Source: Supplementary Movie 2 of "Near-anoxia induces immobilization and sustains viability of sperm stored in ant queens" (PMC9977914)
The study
The authors dissect sperm from the spermatheca (the sperm storage organ) of mated Crematogaster osakensis ant queens and test how oxygen, metabolic inhibitors and pH affect sperm motility and survival.

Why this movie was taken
It compares sperm in ordinary aerobic phosphate-buffered saline (PBS control, 21% O2) with sperm in PBS made anoxic (0% O2) with the oxygen scavenger sodium sulfite (39.44 mM). Sperm are unstained and seen by differential interference contrast microscopy, so colour reports no marker. They were placed in 20 µL of solution under a coverslip with a 0.5 mm spacer; motility was scored within 2 min of dissection. Conditions appear one after another, named by labels in the frames: the first is "Aerobic condition (PBS control)", the last "Aerobic condition (PBS + sodium sulfite) + PBS", in which aerobic PBS has been added to the sulfite sample. The segments between were not checked; an anoxic sulfite segment is expected. Scale bar 50 µm. Frame interval and playback speed are not given.

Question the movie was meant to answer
Does the oxygen level of the surrounding solution affect sperm motility, and how do sperm in the sulfite solution behave once aerobic PBS is added?

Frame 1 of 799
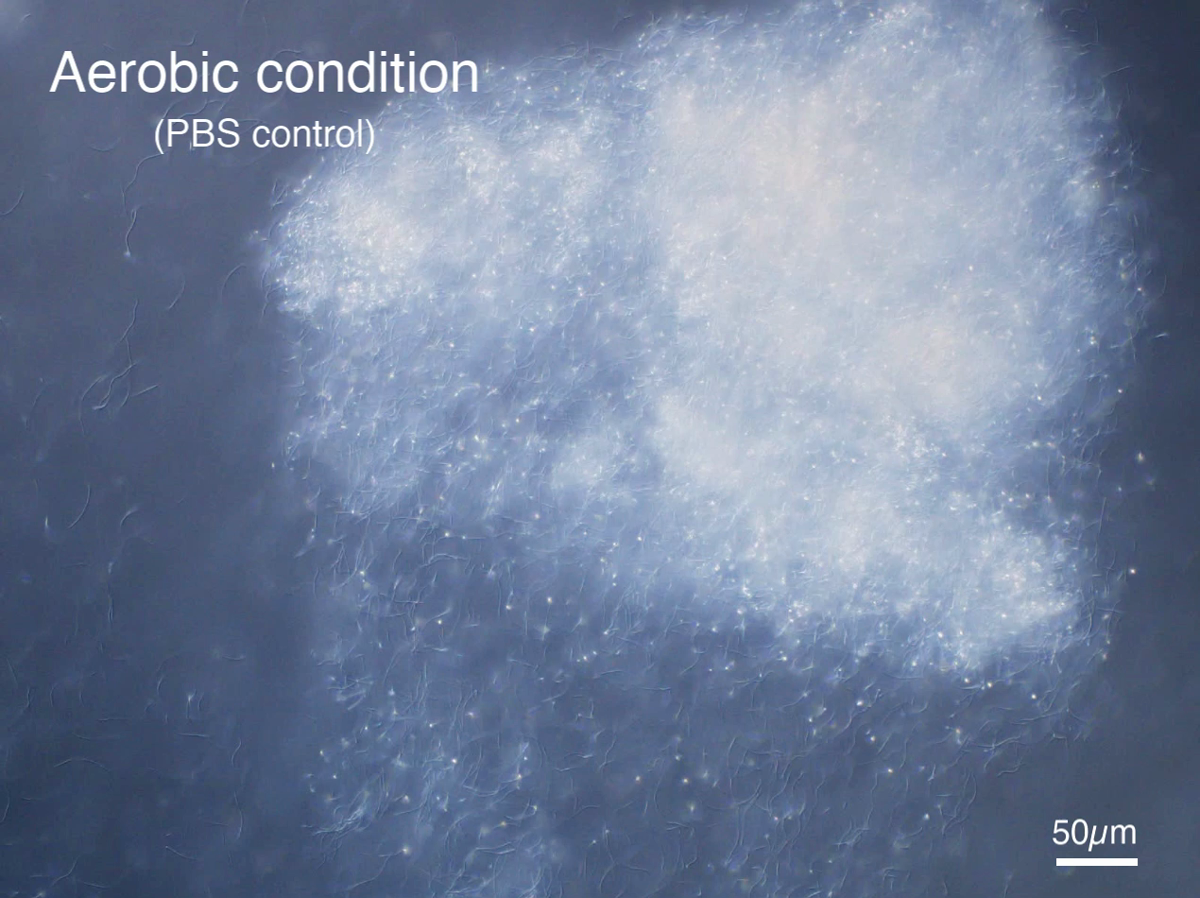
The system is the stored sperm of a mated ant queen, released from her spermatheca into aerobic saline. Ant queens typically mate only early in adult life and then fertilise eggs from this store for years, so the sperm must survive long after the males have died, probably by keeping their activity and metabolism low. Each insect sperm is a slender thread, with a narrow head and a long flagellum in which dynein motors slide axonemal microtubules using ATP. Mitochondrial derivatives run along the tail and can supply ATP by respiration, while glycolysis can supply it without oxygen. PBS normally contains no sugar, so these cells probably rely on internal reserves or carried-over spermathecal fluid.

The experiment asks whether oxygen sets flagellar activity: sulfite removes it by being oxidised to sulfate, and adding aerobic PBS then tests whether any change is reversible.

At this point the sperm are still mostly packed in a dense mass, too thick to resolve individual cells at its core. Around its margins the mass loosens, and separate curved tails, tens of micrometres long, lie in the open saline. The bright points may be heads or tails seen end-on. One still cannot show whether the flagella are beating; that needs later frames.

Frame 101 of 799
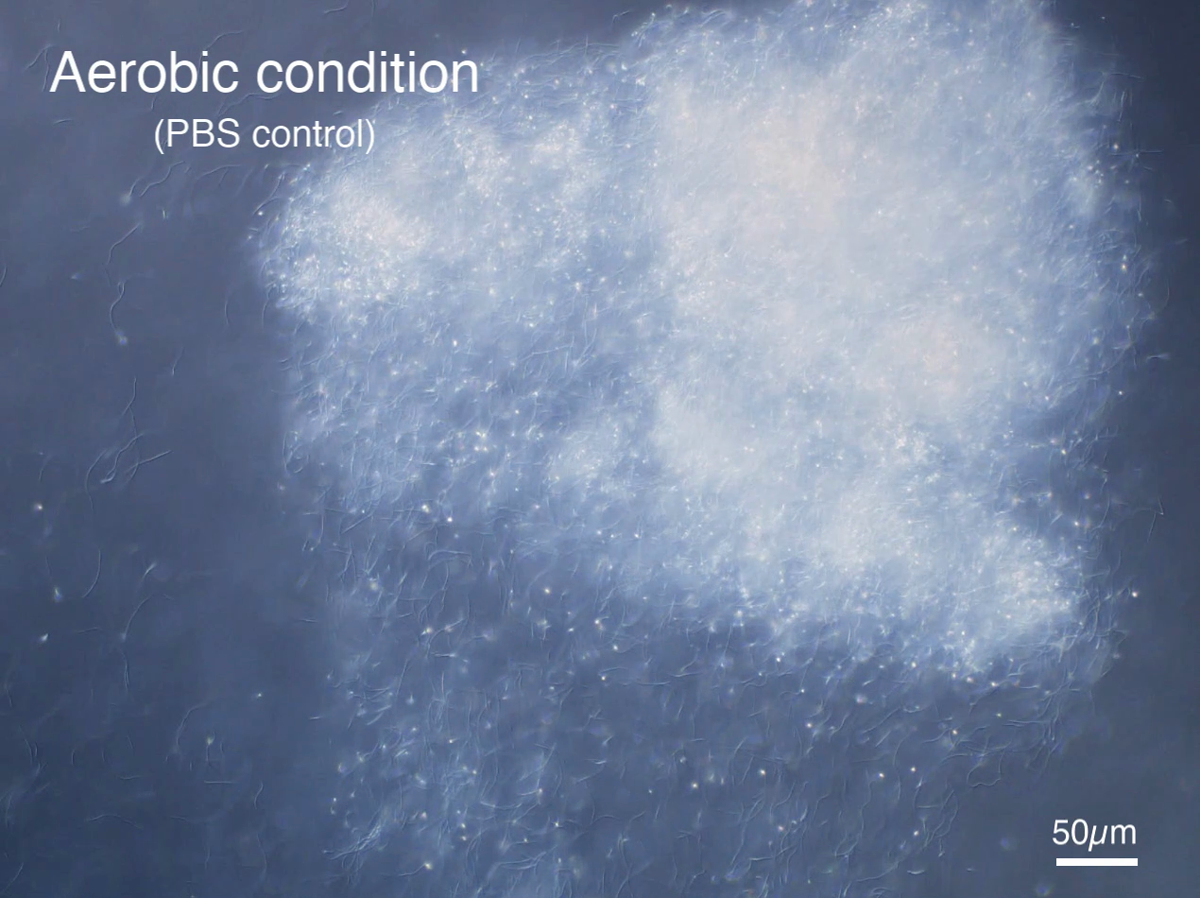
With oxygen available, these sperm are beating in place while they stay together as a cohesive mass. A free tail beside the mass swings from side to side by several micrometres about once every 30 frames, and its bend is renewed each time, which only active dynein sliding would repeat so regularly. Throughout the loosened margin, tails bend and bright points appear and vanish against a core that looks nearly still, probably because crowding hides its cells.

The beating does not carry cells away. Free sperm do travel, by roughly 30 µm over most of this interval, but they share one direction and slow down together, so a settling current under the coverslip moves them rather than propulsion. Sperm can beat strongly without net progress when tangled with neighbours or held at one end, so cohesion is not a sign of inactivity. Respiration is a likely ATP source, but this aerobic view alone cannot show that oxygen is required; it is the active baseline for the sulfite sample.

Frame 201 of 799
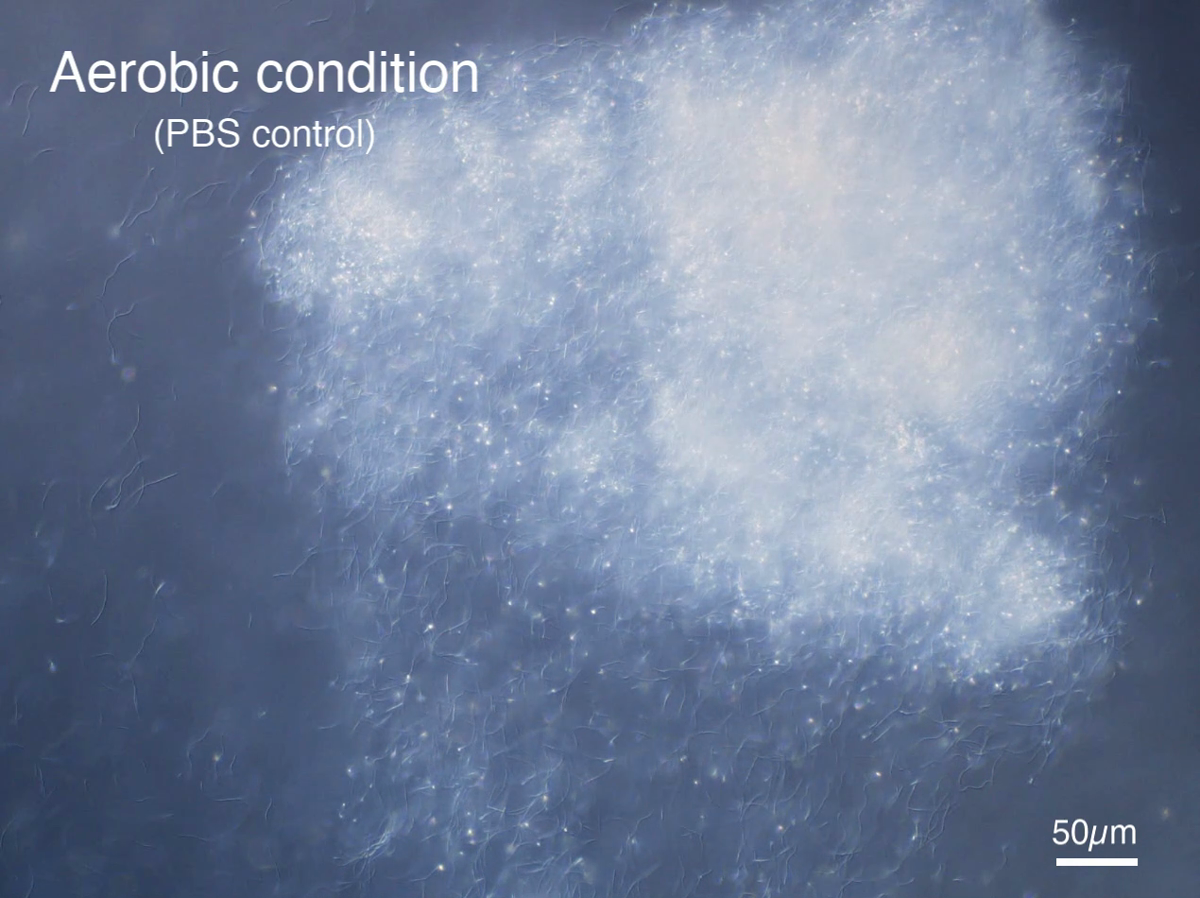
The aerobic sperm keep beating as the current around them dies away. On one free tail beside the mass, a bend forms near the bright end, travels about 15 µm along the flagellum away from it, and is followed by a new bend about 28 frames later. Such travelling bends are the signature of dynein driving the axoneme, because flow would carry or turn a passive thread without renewing its wave.

The drift itself is shared: free cells move about 17 µm in one direction over this interval, less than before, and a crossed pair stays together. In the looser margin most tails and bright points also fluctuate, and the points that brighten, split or vanish are probably heads or tails swung toward or out of focus by the beat.

The mass nevertheless keeps its core and outline, so vigorous beating gives no visible dispersal here. Entangled cells may push against one another, or some may be held at one end. Motility in this preparation should be judged by bending, not by spreading.

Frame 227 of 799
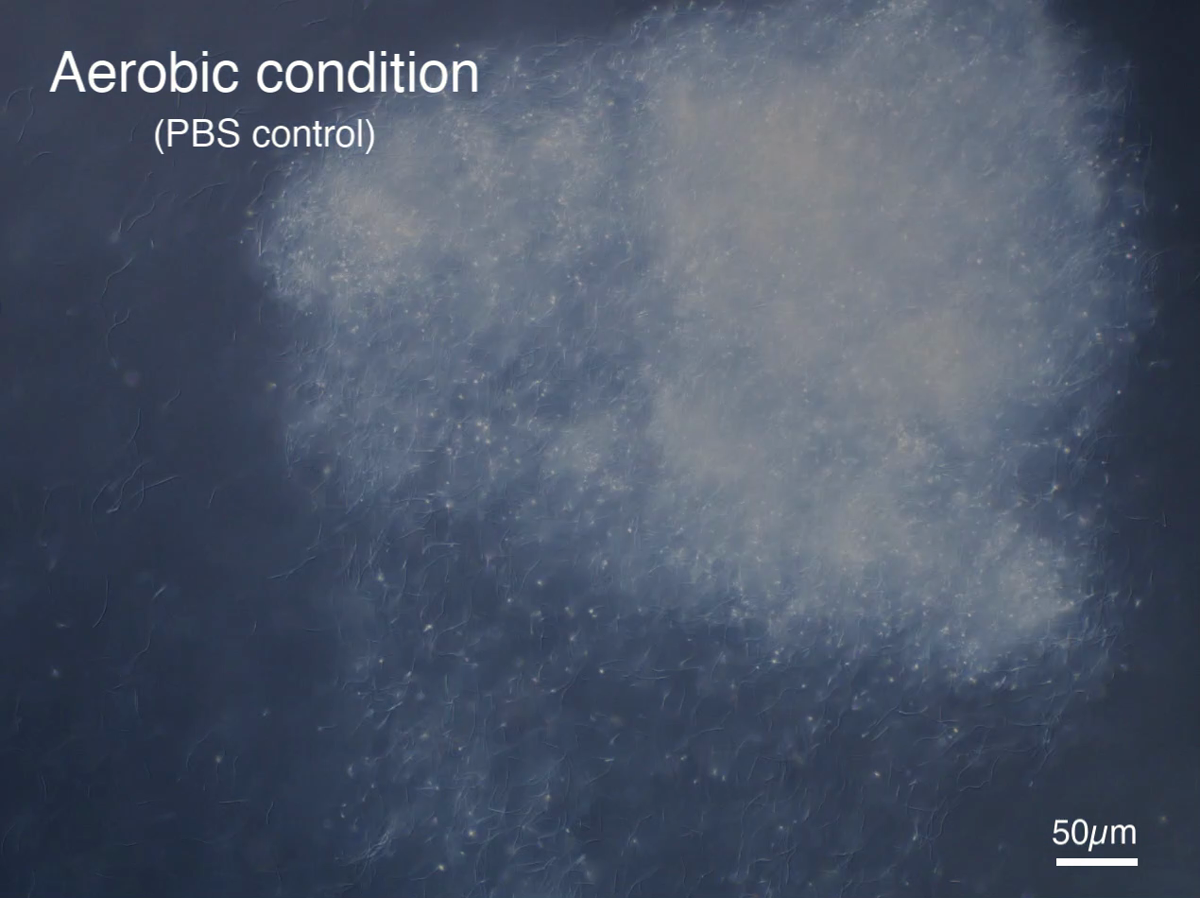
The sperm are still beating at the end of the aerobic segment, now with almost no current to confuse the picture. The free tail followed earlier again forms a bend near its bright end and passes it along the flagellum, while a short tail nearby flexes from one curve to another. In the margin, bright points come and go as heads or tails swing through the plane of focus. Cells and empty saline dim together, which is the clip fading out, not sperm lysing or stopping.

No cell visibly swims away, and the dense core and looser margin hold their outline. Not every tail moves equally: a crossed pair beside the mass keeps nearly the same shape, so some sperm are idle, stuck or beating too slightly to see. The aerobic baseline is therefore widespread beating in place without dispersal. If respiration supplies the ATP for this beat, removing oxygen should stop the bends while leaving the mass in much the same shape.

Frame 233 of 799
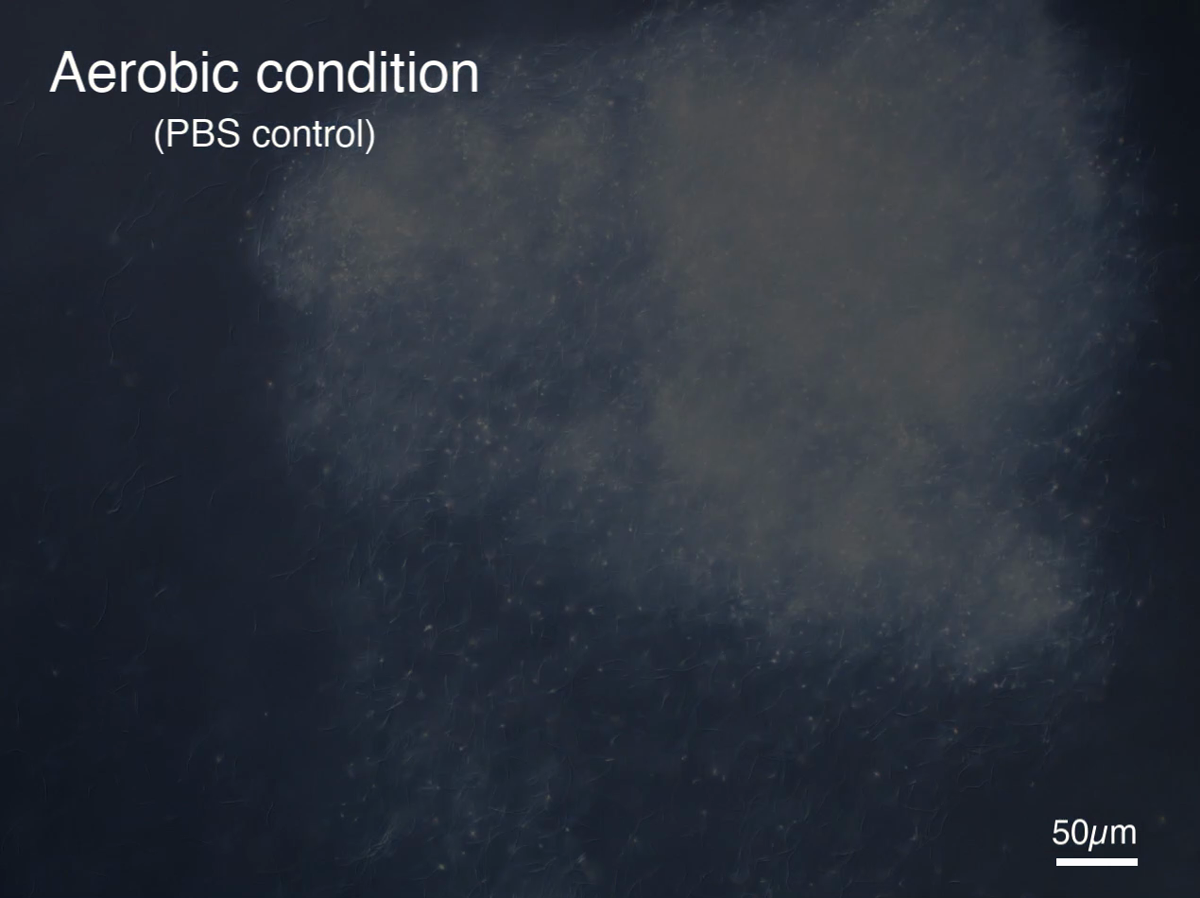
The aerobic sperm go on bending while the clip fades. The free tail with the repeating wave straightens further, and a short tail beside it changes its curve, even though the mass, its margin and most neighbours keep their places. Heads and tails become harder to pick out as the contrast falls, so fewer visible points here cannot be read as sperm stopping, dying or leaving the mass.

So short a stretch covers only a fraction of the roughly 28-frame beat seen in that tail, which is why most cells look unchanged. The aerobic sample therefore ends as a cohesive mass of beating sperm with no visible swimming away. Any stilling caused by sulfite has to be judged in fully lit frames and over more than one beat.

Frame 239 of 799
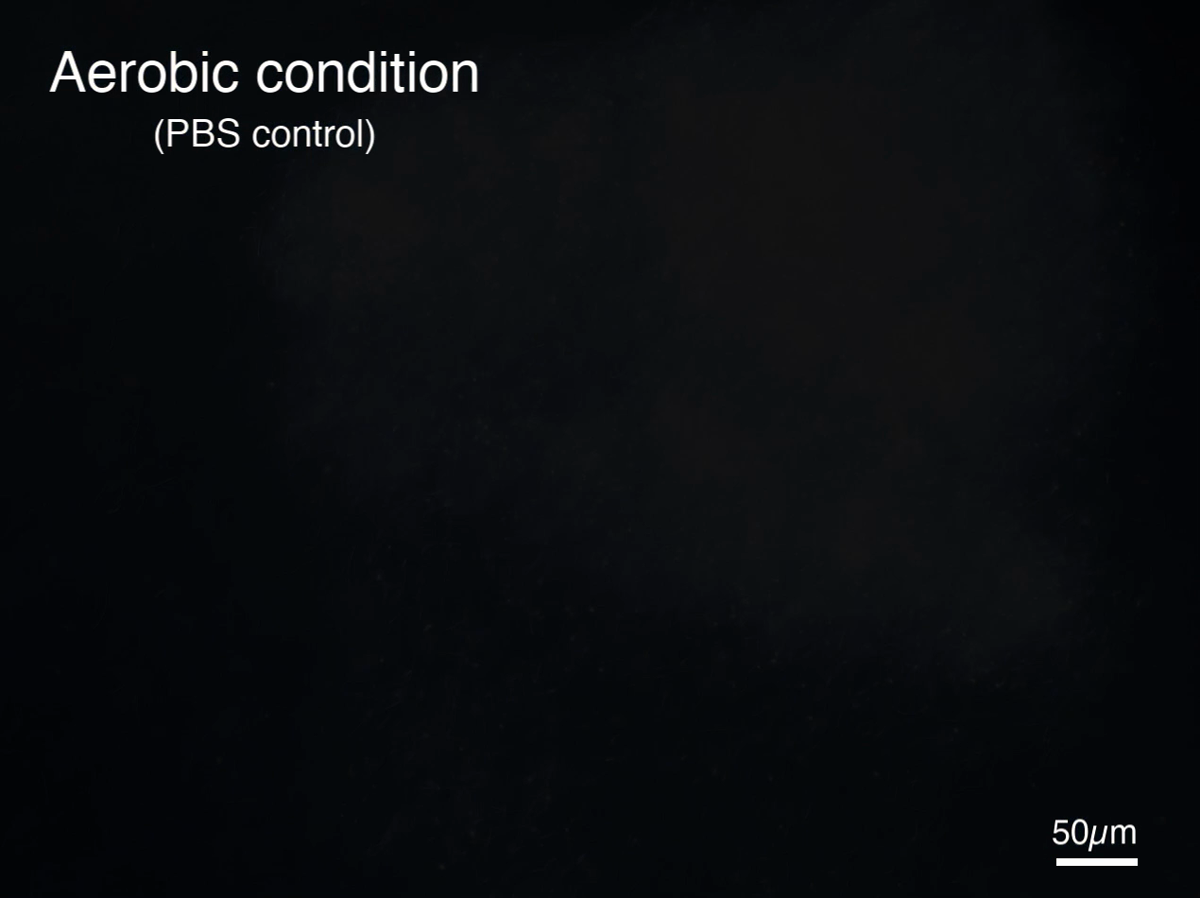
The sperm show no change that can be followed before the aerobic clip fades almost to black: the mass keeps its outline for as long as it can be made out, and individual heads and tails then drop below visibility. Their disappearance belongs to the fade, so it carries no information about motility or survival, and the aerobic record effectively ends here.

What carries forward is a clear baseline. With oxygen present, these stored sperm bent their flagella repeatedly while staying together, without visible net swimming. A sulfite sample that also stays clumped would therefore say nothing about dynein. The telling evidence would be flagella that hold fixed bends without oxygen for longer than several aerobic beats and then bend again once aerobic PBS is added, which would suggest that the cells had been reversibly stilled rather than killed.

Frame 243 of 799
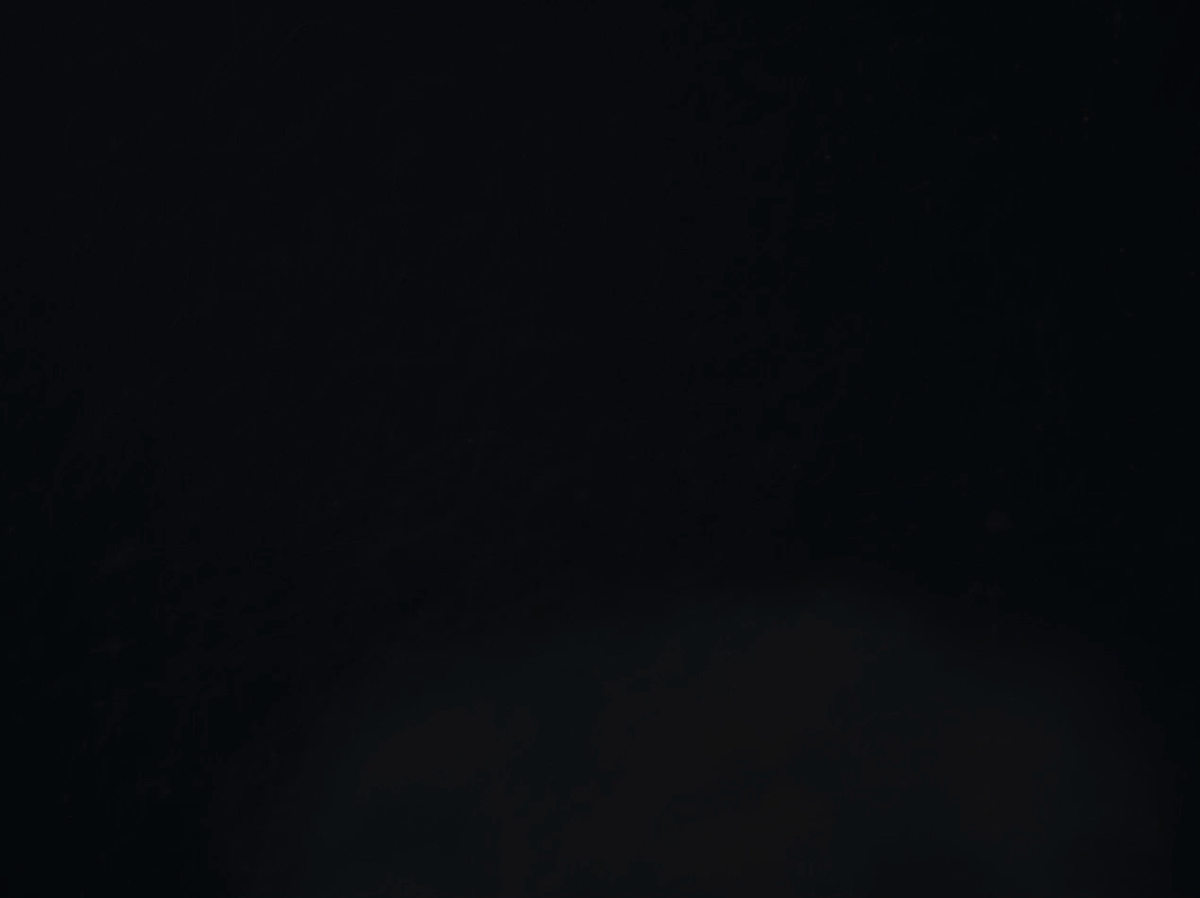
A second preparation of stored sperm now replaces the first, so the new arrangement is not the aerobic cells reorganising. The clip is only beginning to fade in and carries no condition label yet; this is probably the anoxic sulfite sample, but that needs confirming.

These sperm are spread more widely than the first group: many separate, short curved tails lie in the saline around a dense, smooth-edged mass, and some near it lie roughly parallel. Such spreading probably reflects how the spermatheca was opened and how fluid moved under the coverslip, since flow can carry and align passive threads. It cannot be read as better swimming, or as an effect of lost oxygen.

Separated cells should make flagellar bending easier to judge. If this is sulfite, stillness would fit ATP falling as respiration stops, but the added salt also raises osmolality and probably pH, so recovery in aerobic PBS would not isolate oxygen completely.

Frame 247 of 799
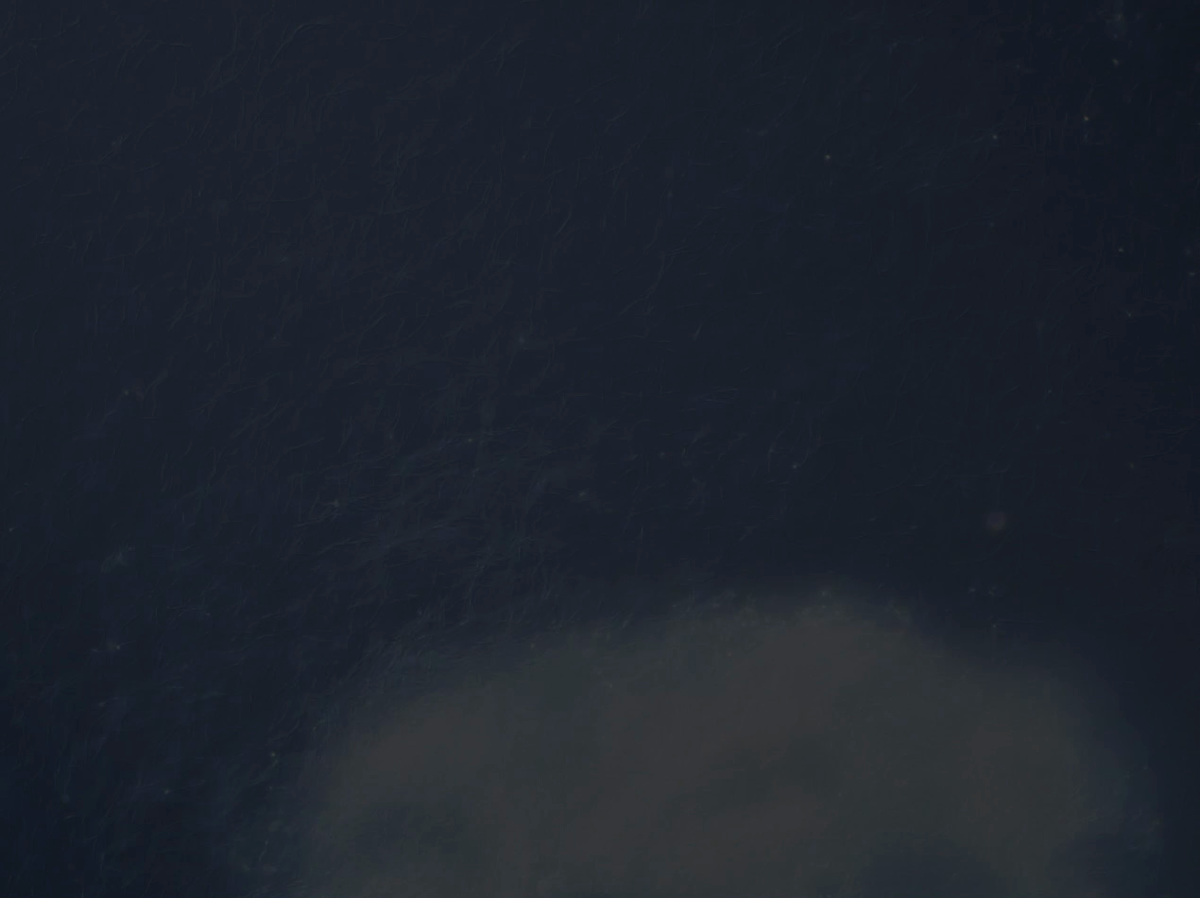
The sperm did not visibly move over these few frames. Their apparent increase is the clip fading in, which brings more tails above visibility, not cells leaving the mass or becoming active. Bright points, a rounded body and the outline of the mass all keep their places, so the current carrying these cells is weak or the interval is too short to reveal it.

The better light slightly corrects my description of the mass as smooth-edged: fine tails and points fringe its margin, and the free tails next to it form a loose, roughly aligned layer. This fits sperm shed from a packed store, although the opaque interior could also include spermathecal tissue.

No condition label has appeared, so sulfite treatment remains a guess. Stillness across so few frames cannot yet be credited to falling ATP; that needs fully lit frames in which individual flagella can be followed.

